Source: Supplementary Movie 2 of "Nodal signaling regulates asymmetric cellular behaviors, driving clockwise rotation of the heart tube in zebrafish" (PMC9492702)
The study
The authors film living zebrafish embryos by confocal microscopy, follow individual heart muscle cells while the early heart forms from left and right primordia, and test what Nodal signalling does in it.

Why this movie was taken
It is part of the basic description of normal heart tube formation. The embryo is Tg(myl7:EGFP-CAAX), with no knockdown described; membrane-targeted GFP (shown in grey) outlines myocardial cells only. Cells of the left primordium are overlaid with colours added by the authors; coloured dots mark tracked individual myocardial cells. The colours are annotations, not fluorescent reporters. Single panel, dorsal view, anterior to the top, after an opening title card. Volume-rendered stacks (30-50 planes, 2 µm apart) were acquired every 10 min; recording began at about 20 h post-fertilization. This version contains only the coloured images from Supplementary Movie 1, so it may skip time points. The clock (h:min, upper right) gives time since recording began; the last frame reads 08:50. No scale bar is visible in the frame seen.

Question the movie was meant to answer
Does the shape of the heart primordium change over this period, and if so, how, and what happens to the positions and shapes of its labelled cells?

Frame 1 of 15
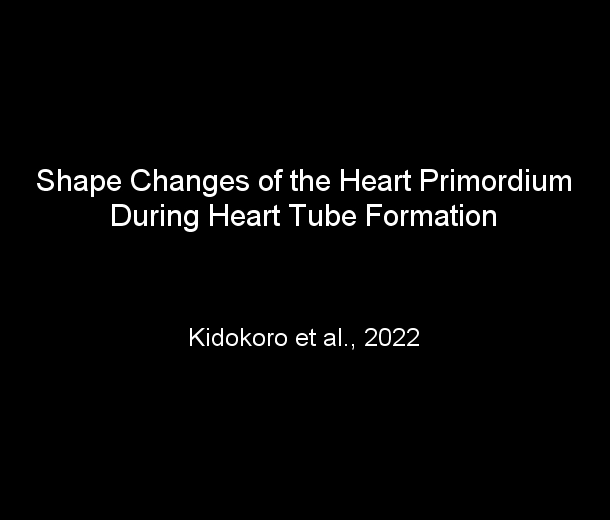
The zebrafish heart begins as two sheets of myocardial precursors in the left and right lateral plate mesoderm. Earlier work shows that these epithelial sheets move to the midline and fuse around endocardial precursors, first behind and then in front, to make a shallow cone or disc. From about 20 h post-fertilization that disc turns into a tube: its centre becomes the arterial (mainly ventricular) end and its rim the venous (mainly atrial) end, while the whole structure shifts to the left and rotates. Nodal (Southpaw), active in the left lateral plate, biases this movement and makes left cells migrate faster.

How a broad, flat sheet becomes a long, narrow tube is less obvious. The cells could stretch, divide, be added at the venous pole, or exchange neighbours so that the tissue converges and extends. Membrane-targeted GFP under the myl7 promoter outlines only differentiating myocardial cells, so tracking left-primordium cells can help separate these options: rearrangement should change the spacing and order of marked cells, whereas stretching should lengthen the cells themselves.

This frame is only the title card and shows no embryo. It announces shape change in the primordium but gives no evidence yet; the starting state, probably a fusing or newly fused disc, remains to be seen.

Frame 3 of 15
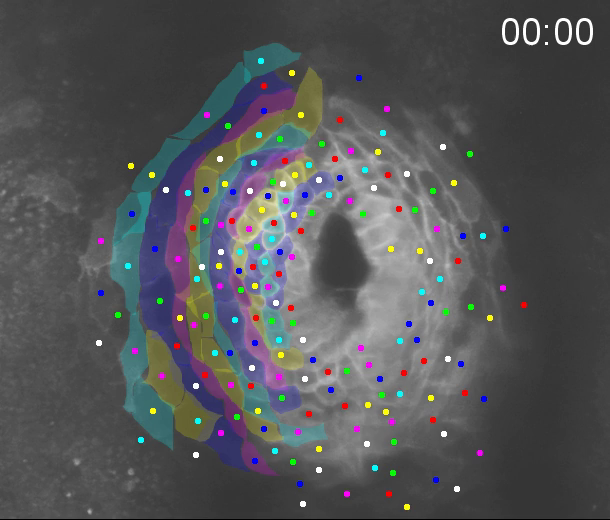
The two primordia have already met around the midline, so the myocardium is a closed ring at about 20 h, confirming the disc suspected earlier. GFP-outlined cells surround a central opening that lacks myocardial signal; from other work, endocardial precursors lie there.

The authors have divided the left primordium into nested arcs, each roughly one cell wide, running from the opening to the rim. Cells near the centre, the future arterial/ventricular side, are small, compact and polygonal. Cells toward the rim, the future venous/atrial side, look larger and flatter, many of them stretched along the circumference. This gradient may reflect taller, more mature epithelium centrally, or tension around the rim; one projected view cannot decide.

The arcs are long around the ring, and their radial stack is shorter. If centre-to-rim becomes the tube's axis, the tissue must narrow circumferentially and lengthen radially. Intercalation would make neighbours within an arc separate as cells from adjacent arcs move between them. This is the baseline, so no movement is shown yet.

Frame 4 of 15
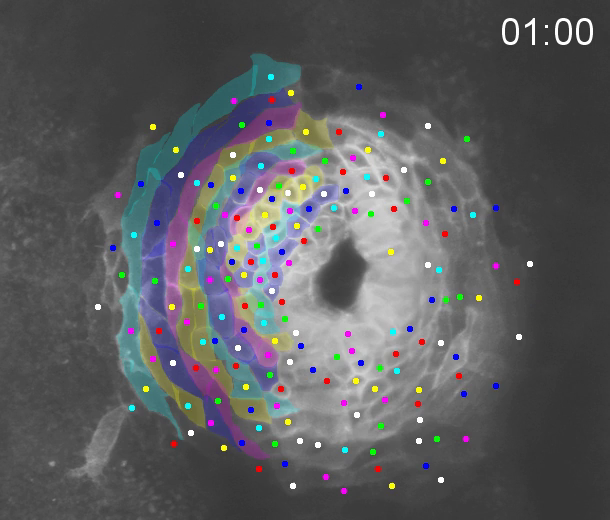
The ring begins to close, mainly from back to front. Over this hour posterior cells move forward and left and travel farthest, left rim cells slide forward along the ring, and anterior cells come backward to meet them. Right rim cells also move forward, nearly as fast as left ones, so little left-right difference shows yet. Cells just left and in front of the opening shift least. The left primordium turns slightly clockwise, but its right-hand counterpart does not swing backward, so this is convergence more than rotation. Earlier work reports faster left-sided cells under Nodal (PMC3554567); this hour neither shows nor tests that clearly.

The left primordium shortens by roughly a tenth from front to back, and the central opening loses about two-fifths of its area. The arcs remain largely continuous: about nine in ten contacts between tracked left cells persist, so exchange is limited. The left stack does not widen radially; the sheet may be steepening into a cone, which a dorsal projection would foreshorten.

Rim cells show clearer GFP outlines, probably because myl7 expression is rising there as they differentiate, although height changes could contribute.

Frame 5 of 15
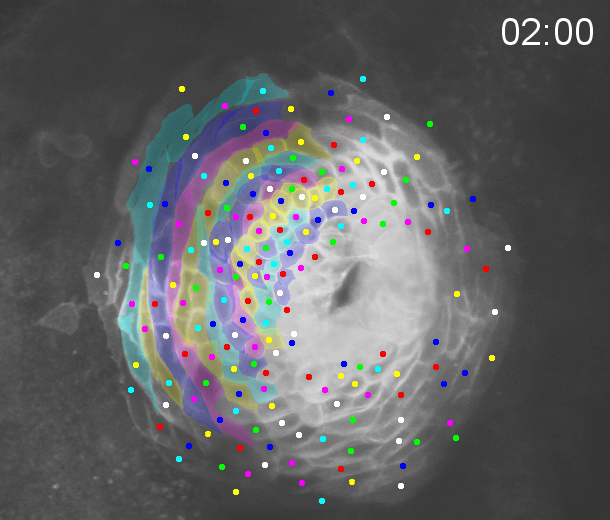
The ring is now closing and steepening toward a cone. The central opening has collapsed to a narrow slit, with small inner cells edging in from the left and right-sided cells moving in further. Stronger GFP around the slit could mean rising myl7-driven expression, or cells tilting so that membranes overlap in this view.

Left rim cells again slide forward and posterior cells move left and forward, while right and right-anterior rim cells move inward and leftward, some also forward. Because no right-sided cells swing backward, this is not a rigid rotation; left-sided forward movement is combined with convergence.

The left primordium shortens by about another tenth along the ring without widening radially, perhaps because lengthening is hidden in depth. Near its left edge, one outer segment extends forward as a thin wedge between the adjacent arcs, possibly early intercalation or simply cell elongation. About nine in ten contacts between tracked left cells persist, so exchange is still limited.

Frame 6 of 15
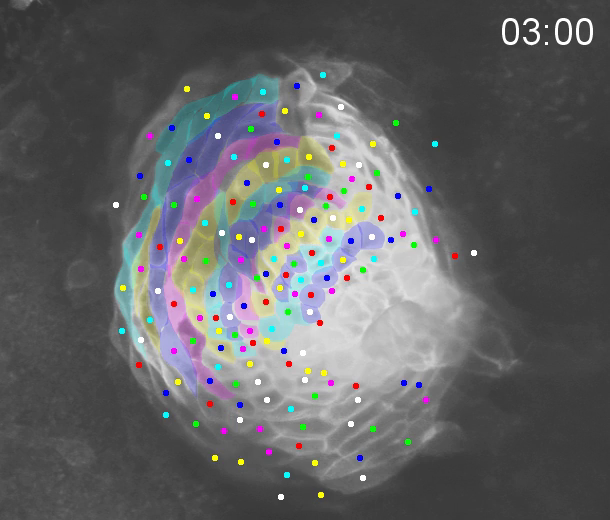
The disc is becoming a tilted cone and now turns clockwise, its arterial centre and venous rim moving in opposite directions. Inner left cells travel rightward and backward, while left rim cells slide forward at more than twice their earlier pace, posterior cells sweep left and forward, and right rim cells move leftward. Across the tracked cells this adds roughly 10° of clockwise turn, more in the left primordium, matching the cone rotation that earlier work links to faster left-sided cells (PMC12539208). The slit is no longer visible; since the apex is swinging right and backward, the arterial lumen has more likely turned out of view than sealed. The right wall, now seen more edge-on, appears as crowded, slender outlines.

The left primordium clearly lengthens from rim to centre, by about a fifth, and shortens around the ring by about a sixth, the first convincing convergent extension pattern here. Tilting contributes, because the left wall is presented more openly, which may also explain why the innermost cells look larger. The cells have not stretched along the new axis to match; inner ones remain compact. Some middle arcs become ragged, pinching to slivers between neighbours, which suggests local intercalation, probably through junction remodelling, although most neighbours still travel together.

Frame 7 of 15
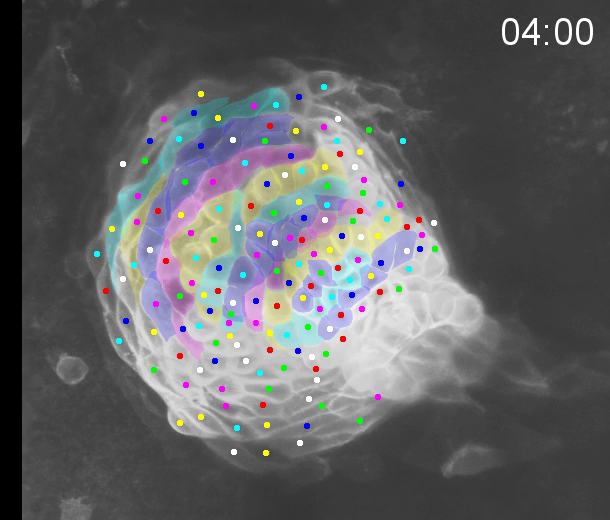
The cone keeps turning clockwise and tips further over, elongating into a short, wide tube. Its arterial apex now projects rightward and backward past the venous rim as a knob of compact, rounded cells, supporting the earlier guess that the lumen turned out of view rather than sealed.

The rim keeps converging: left rim cells slide well forward, and posterior and right-posterior cells sweep left and forward, now at least as fast, while cells near the apex go the opposite way. These are relative movements, because the field was re-centred, but the opposition itself does not depend on that; the tracked cells turn together by roughly another 10°.

The left primordium becomes longer from rim to apex than around the ring, reversing its starting proportions, and intercalation is now clearer. Some cells once strung along an inner arc stand side by side along the new axis, and one middle arc has bunched several cells wide. Outer cells also become shorter and broader, so shape change contributes, and tilt exaggerates the lengthening. No division is evident among the marked cells. Junction remodelling, probably driven by actomyosin, could produce this rearrangement without breaking the epithelium.

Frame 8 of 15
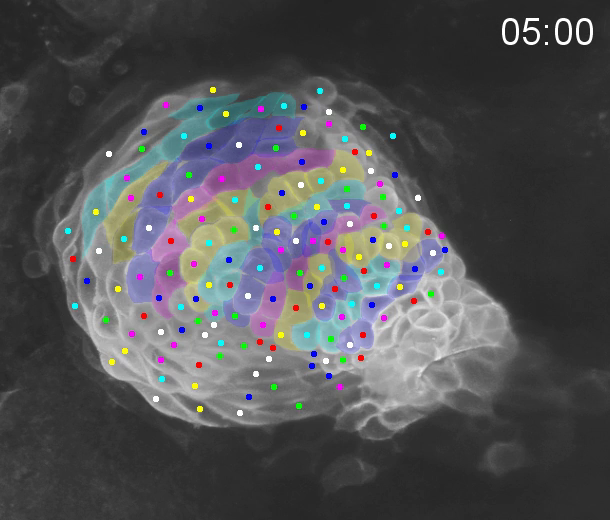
The short cone is becoming a tube: its venous and arterial ends move apart while its girth shrinks, so the myocardium is now clearly longer than it is wide. Apical cells advance rightward as left rim cells move outward and forward. Posterior rim cells travel farthest, sweeping left and forward, whereas anterior rim cells barely move. Convergence is therefore uneven, with the posterior wall being drawn in toward a nearly stationary front.

In the left primordium, rim-to-apex length increases again and the arcs' posterior ends pull forward. Several outer cells that were elongated around the ring become squarer, so circumferential shortening of cells contributes here, although rotation toward the viewer may exaggerate it. Nearer the apex, compact cells from adjacent arcs remain interspersed, and one inner arc now runs obliquely along the axis, supporting intercalation rather than axial stretching. Relaxing rim tension and actomyosin-driven junction remodelling could act together, but neither is visible directly.

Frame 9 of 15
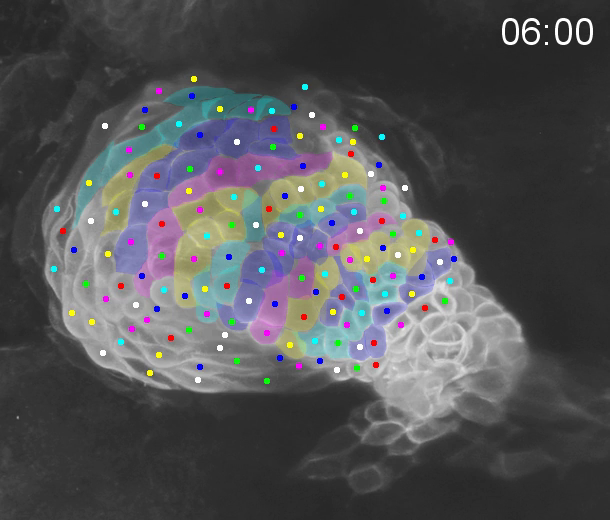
The tube narrows and lengthens about equally, each by roughly a tenth, because the posterior wall is being drawn round toward the left while the arterial end pulls away. Posterior rim cells again travel farthest, leftward and forward, while middle left-primordium cells hardly move and cells near the arterial end creep rightward and slightly backward.

Between the advancing posterior cells and the nearly static left domain, at least six tracked cells drop out of view. They probably turn under as the wall folds there, although the authors' tracking could have failed; earlier work describes asymmetric involution of the myocardial field.

The left primordium's outer arcs shorten as their posterior ends move forward, but about 19 in 20 contacts between marked neighbours persist, many more than in the previous hour. Tissue bending and rotation therefore probably contribute more than new intercalation, while the earlier side-by-side arrangements persist. Posterior cells beside the left domain now show rounder outlines, whereas those along the tube's edge remain slender, consistent with the wall rolling dorsally, although real rounding could add to this.

Loosely arranged GFP-positive cells are more exposed behind the arterial knob. They could be later-differentiating myocardium or right-sided cells uncovered by the sweep; this view cannot establish their origin.

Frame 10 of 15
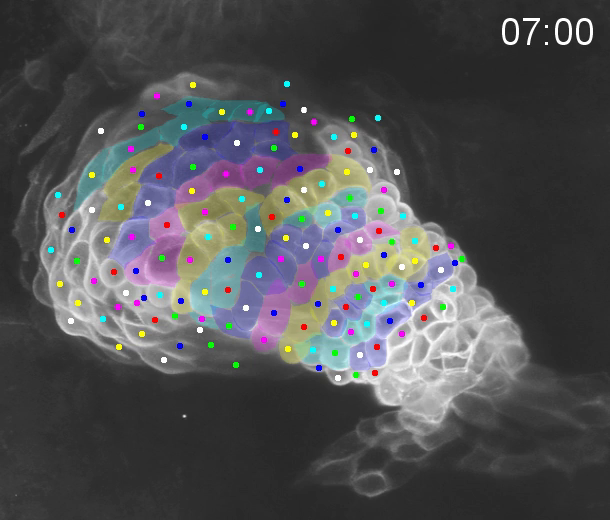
The tube now loses girth more than it gains length, narrowing by about a tenth for a few percent of elongation. Posterior rim cells again travel farthest, left and forward, and right-anterior rim cells also move forward and left. The left primordium's middle cells stay nearly still, but its arterial third slips backward, against the rim's movement. Narrowing therefore probably comes mostly from the wall being drawn round and inward at the venous end, while the opposed arterial shift fits the tube turning as a whole.

Where the advancing posterior cells meet the nearly static left domain, tracked cells crowd together beside a darker groove, suggesting that the sheet folds or tucks underneath there. Venous-side cells at the left edge, slender an hour ago, now show rounder, bulging outlines, consistent with the wall rolling into view, though real rounding or circumferential relaxation could add to it.

Rearrangement within the left primordium is local. In one middle arc, the posterior-most cell shifts rimward and now lies beside its neighbour along the tube axis, a small intercalation-like step. Almost all other contacts hold, and no marked cell clearly divides.

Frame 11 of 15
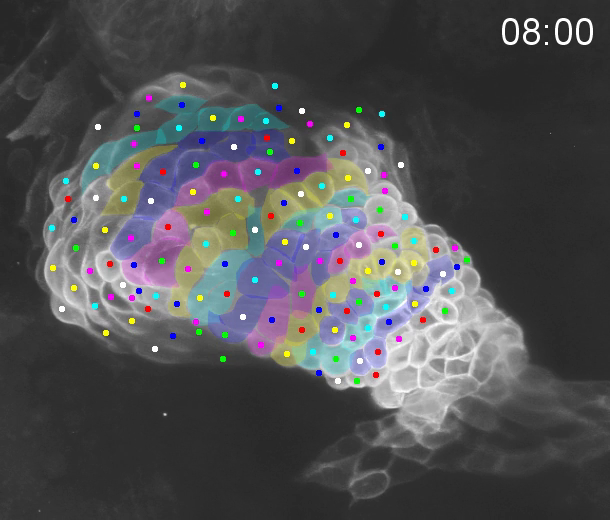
The tube is still closing at its venous end, but little new rearrangement is visible. Posterior rim cells slide left and forward, and cells around the left margin move forward, while the arterial end barely shifts. Anterior rim cells drift slightly leftward, away from it, so the axis gains little length while the venous mouth narrows from behind.

The facing wall now moves against that sweep. Posterior cells of the left primordium edge backward as rim cells just behind them pass forward. Two cells marked in this crowded zone an hour ago can no longer be found, supporting the suggested tuck, although tracking could simply have been lost. The wall is probably curling under or rolling about the tube's axis.

Within the left primordium almost all neighbours hold their places, and earlier side-by-side arrangements persist. Intercalation has therefore slowed here, leaving bending and turning of a coherent epithelium to do most of the remaining narrowing.

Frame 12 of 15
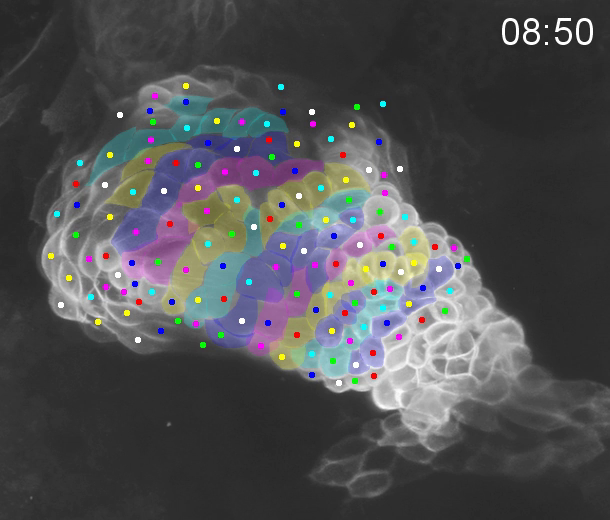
The venous end is still turning and drawing in slightly, while the rest of the tube holds its shape. Rim cells circulate clockwise: posterior cells move left and forward, left-margin cells move forward, and those at the left-anterior corner move forward and right, the quickest in each group keeping similar pace. That corner shifts inward, so the mouth narrows without lengthening the axis.

The arterial end and middle of the left primordium barely move, while cells along its posterior edge slip slightly backward and left. This opposition strengthens the idea that the tube is rolling about its axis, which fits earlier work in which left cells end up in the dorsal wall. Tracked cells in the crowded groove all persist and advance together, so tucking under there gains no further support.

Left-primordium neighbours almost all stay together, though some middle-arc cells change outline slightly. The tissue is probably keeping the narrow, elongated arrangement produced by earlier intercalation while bending and rotating as a coherent epithelium.

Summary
At about 20 h post-fertilization, the left and right primordia already formed one epithelial ring around a myocardium-free centre. From other work, that centre becomes the arterial end and the rim the venous end.

During 00:00–02:00, the ring closed from back to front and then from the right, and its opening narrowed to a slit as the disc steepened into a cone. During 02:00–05:00, the cone turned clockwise and tipped, its apex swinging right and backward while the rim swept left and forward; over the whole movie the tracked cells turn by roughly 45°, mostly then. The left primordium shortened around the ring and lengthened from rim to apex, with arcs bunched or interspersed. During 05:00–08:50, posterior rim cells kept sweeping left and forward, several tracked cells dropped from view at the left domain's posterior edge, and the tube lengthened until about 07:00 while losing girth. Left-primordium neighbours then mostly held their contacts.

Early convergence with rearrangement and clockwise rotation, followed by bending and turning of a coherent sheet, thus built the tube. Actomyosin-driven junction remodelling is a probable motor, but was not visible.

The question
Yes, the primordium changes shape. The left domain starts about twice as long around the ring as from rim to centre (frame 3). It shortens around the ring during 00:00–02:00, lengthens from rim to apex during 02:00–06:00, and ends about 1.6 times longer along that axis (frames 9–12). Its projected area ends almost unchanged, as expected if convergence pays for extension. About a tenth of contacts between tracked left cells were lost each hour until 05:00, then only 2–5%; about two-thirds lasted throughout. Together with bunched, pinched and side-by-side arcs, this supports convergent extension by intercalation. Outer cells also become squarer, whereas inner cells stay compact, so axial stretching is not the main cause. In the authors' companion movie of another embryo, with finer sampling, two cells meet between two former neighbours, and an outer left row shortens by more than half as its cells shorten and come to lie side by side.

The mechanism is only partly answered: tilt and rotation alter projected lengths and apparent contacts, and hourly sampling misses individual junction exchanges. Nodal's role is not tested.

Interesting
1. Outer left cells lose their circumferential elongation as the rim narrows (02:00 to 08:50). Rim tension may relax, or the rolling wall may present different faces. Moderately sure of the shape change, unsure of the cause. Laser-cut rim junctions early and late, compare recoil, and measure cell shape in three dimensions.

2. Anterior rim cells shift backward at first but move little from 04:00 to 07:00, while posterior cells travel farthest. The front may be anchored to neighbouring tissue, making closure one-sided. Fairly sure of the relative motion, though re-centring obscures absolute movement; anchoring is a guess. Track against the notochord, and ablate anterior attachments.

3. Loosely arranged, dimmer GFP-positive cells trail from the arterial end, visible from 04:00–05:00 and persisting at 08:50; a similar tail appears in the companion embryo. They could be later-differentiating myocardium, perhaps second heart field, or right-sided cells uncovered by the sweep. Sure they are present, unsure of identity. Photoconvert them, follow their descendants, and combine with a tbx1 reporter, which marks late-added progenitors (PMC5962599).

